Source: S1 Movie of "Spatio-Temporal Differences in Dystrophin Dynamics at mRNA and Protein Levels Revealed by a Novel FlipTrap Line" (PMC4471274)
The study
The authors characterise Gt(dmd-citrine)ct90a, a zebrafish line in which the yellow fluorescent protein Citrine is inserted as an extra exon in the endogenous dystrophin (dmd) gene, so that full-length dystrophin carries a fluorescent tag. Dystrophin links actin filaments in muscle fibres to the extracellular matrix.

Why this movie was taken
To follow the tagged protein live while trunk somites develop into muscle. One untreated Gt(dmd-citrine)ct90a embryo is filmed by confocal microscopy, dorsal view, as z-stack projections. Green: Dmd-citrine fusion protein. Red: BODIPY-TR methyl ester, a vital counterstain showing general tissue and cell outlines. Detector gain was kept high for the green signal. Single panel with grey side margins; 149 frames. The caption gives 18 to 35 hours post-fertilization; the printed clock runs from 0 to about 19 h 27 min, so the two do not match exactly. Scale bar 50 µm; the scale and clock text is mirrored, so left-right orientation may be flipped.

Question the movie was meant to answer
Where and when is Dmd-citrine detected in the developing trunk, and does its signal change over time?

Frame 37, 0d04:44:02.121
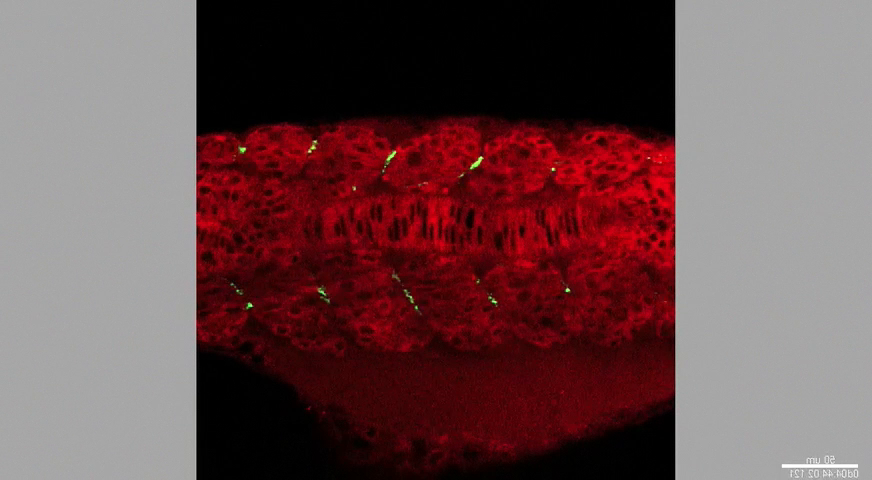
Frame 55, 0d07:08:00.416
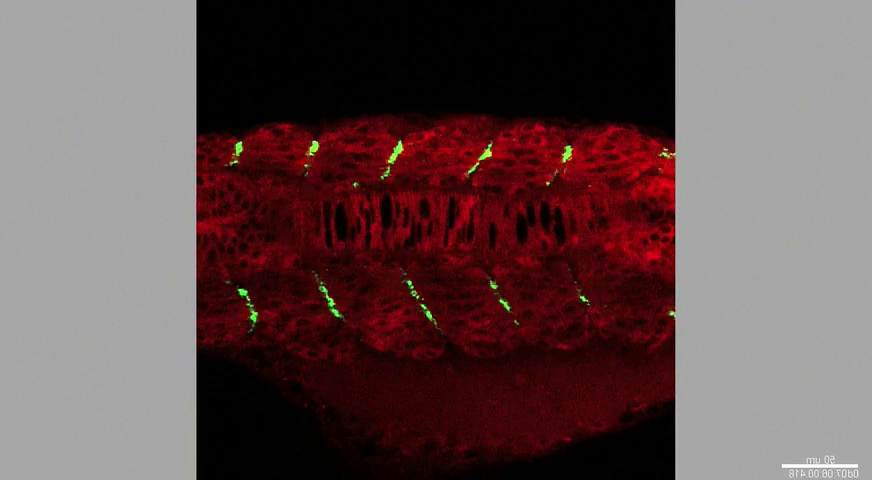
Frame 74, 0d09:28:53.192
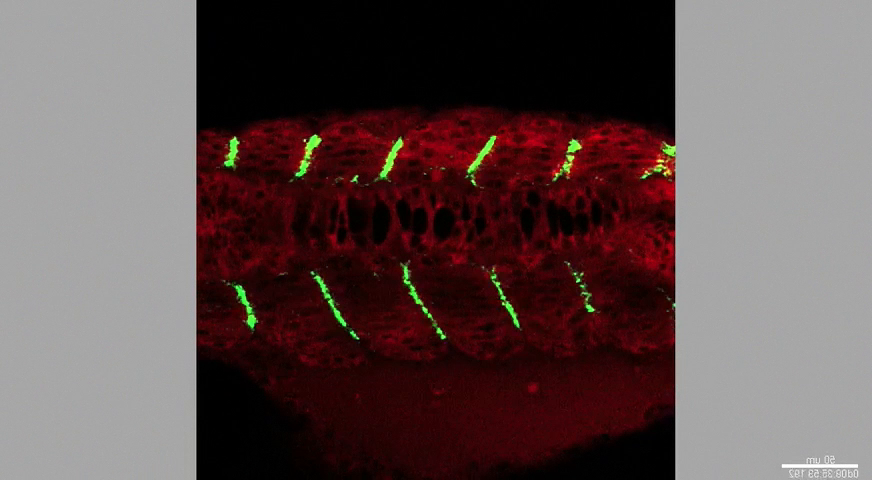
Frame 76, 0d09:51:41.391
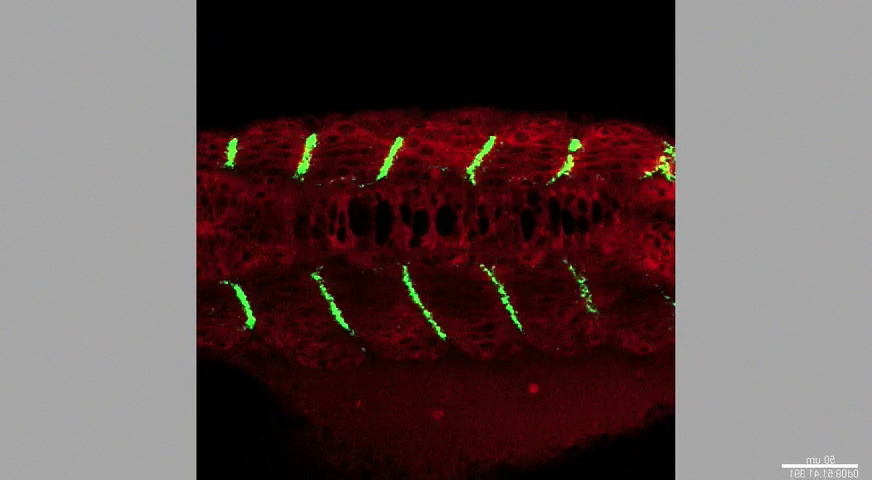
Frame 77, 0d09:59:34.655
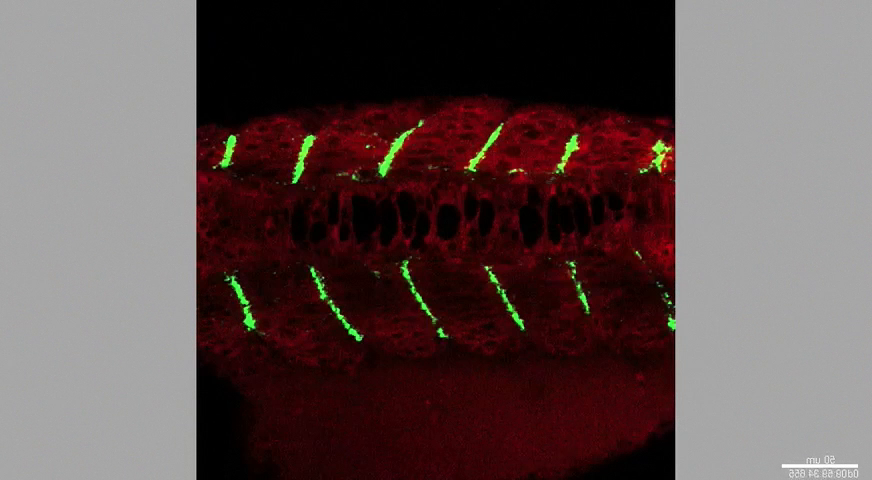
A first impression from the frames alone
Mid-segment dystrophin clusters become notches, apparently on both sides. Seen: small Citrine clusters recur midway between borders on the medial edge. Away from the yolk they become peaks pointing into the somite. On the yolk side, the lining between the second and third bands of the close-up dips away from the notochord mid-segment in late frames, with puncta just inside the somite. The notes describe the peaks only on the far side; a matching dip on the yolk side makes a repeated anatomical feature more likely. Established work cited in the notes: medial mid-fibre acetylcholine receptor clusters form before axons arrive, and dystrophin collects at putative neuromuscular junctions. Inference: an early synaptic site, a motor-axon entry notch, or indentation by migrating sclerotome or neural crest cells on the medial surface.

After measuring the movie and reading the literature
Dystrophin-lined dents at mid-segment beside small bodies
In one living zebrafish embryo, the inner face of all six measured muscle blocks, on both sides of the body, developed a dystrophin-lined dent near mid-block, where the general stain was already brighter than in neighbouring stretches; in at least three blocks this brightness looks like a small cell, whose identity was not tested.

First, what is missing. No marker identifies cells, axons or receptors; there is one embryo and no z-stack. The one identity-free test of a persisting cell, tracking a bright body against control tracks, was mixed: 4 of 6 segments, two narrowly.

Zebrafish trunk muscle is divided into blocks, and dystrophin first collects at their ends. The first reader saw small clusters midway along the inner face that become notches. That is confirmed: multi-frame medians show a mid-segment dent in six of six segments, three per side, at roughly 0.53-0.72 of the distance between bands where measured. Two details change. The frame-30 spot is transient and off-centre; the first lasting one appears at frame 36. An isolated cluster comes first in four of six segments; in yolk2 and yolk3 dystrophin arrives only at about frames 100-106.

The addition comes from the red counterstain. With all green pixels removed, mid-segment red exceeds the flanks by median in six of six segments (1.28 to 1.65 times) and in 97 of 102 segment-frames. At frames 60-66, before green is detected in five of six, the ratio is 1.23-1.71. In three segments the material looks like a cell: about 7-8 um wide under the arch in far2, and with a nucleus-like hole in yolk2 and yolk3. Against this, the brightest red spot fell mid-segment in about 36 of 48 scanned samples, only 1 of 6 at frame 54; far1 has no clear body; yolk3 fell below 1 in 4 of 17 frames. Zones were chosen after looking.

I favour, at about one in two, muscle moulded around a cell on the mid-segment path. Neural crest streams through each somite's centre alongside motor axons; sclerotome-derived cells surround the notochord. A synaptic site is nearly as likely and can coexist: receptor clusters occupy this same face and age, and dystrophin is at junctions by 2 dpf. An oblique cut is not excluded; the far2 cap fades beside a frame jump.

The paper's six figures and text show dystrophin at borders only. S3 Fig, from this movie, could not be opened. Seven searches found no such dents. What remains new is their description in one embryo; the cause is open.

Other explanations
(1) Early synaptic/receptor site, about 0.45, can coexist with the best explanation. For: receptor clusters form on the medial face at the centre of muscle, before axons (PMC2809748); dystrophin at putative neuromuscular junctions by 2 dpf (PMC4601390); compact patch first in 4 of 6 segments. Against: no early patch in 2 of 6; no receptor or axon label. Not tested.
(2) Motor-axon groove alone, about 0.2. Same place and time. Against: body about 7-8 um, nucleus-like hole in yolk2/yolk3. A growth cone is not excluded in far2.
(3) Oblique cut or z-drift as the whole cause, about 0.2. For: frame jump after 76 is the second largest in the movie and coincides with loss and return of the far2 cap; single-plane look despite a 'projection' caption. Against: 6 of 6 segments, both sides, lasting hours. Needs z-stacks.
(4) Notochord vacuole bulging, below 0.1, judged by eye only.
(5) Noise, saturation or bleed-through, below 0.05 for existence of the feature: survives 9-11-frame medians, and the red excess survives removal of green pixels. High gain prevents intensity claims.
(6) Muscle pioneers or adaxial cells that stay medial, about 0.1: receptor clusters stay on them, but the bodies seen are short, not segment-long.

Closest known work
Nearest: PMC2809748 (opened). Same species, ages (about 17-28 hpf) and place: receptor clusters on the medial face at the muscle centre. Differs: no dystrophin and no dent in the passages read. LEFT AS NEW: dystrophin-lined mid-segment dents on the medial face, live, in 6 of 6 segments of one embryo, beside counterstain-rich material.
PMC4601390 (opened): dystrophin at putative junctions at 2 dpf; later, fixed or mosaic.
PMC3548841 (opened): neural crest streams in the somite centre, shared with motor axons; no dystrophin in the passages read.
PMC6235400 (opened) and PMC12425304 (opened): sclerotome-derived cells around the notochord at 24 hpf; no muscle lining in the passages read.
PMC3486873 (opening only): adaxial cell fates; not opened.
PMC4471274 (source, opened): the line; feature not described.

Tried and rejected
Automatic maximum-dip detection failed on slanted bands. The chance value 0.002 is not used: window set after looking, segments not independent. 'Frame-30 cluster starts the notches' rejected. 'Clusters always come first' rejected, 2 of 6 against. 'The same cell persists for hours in each notch' not upheld: tracking beat controls in 4 of 6, two narrowly. Late red increase in far-side notches may include Citrine bleed-through, so green pixels were excluded. My earlier draft gave eight searches; the number is seven.

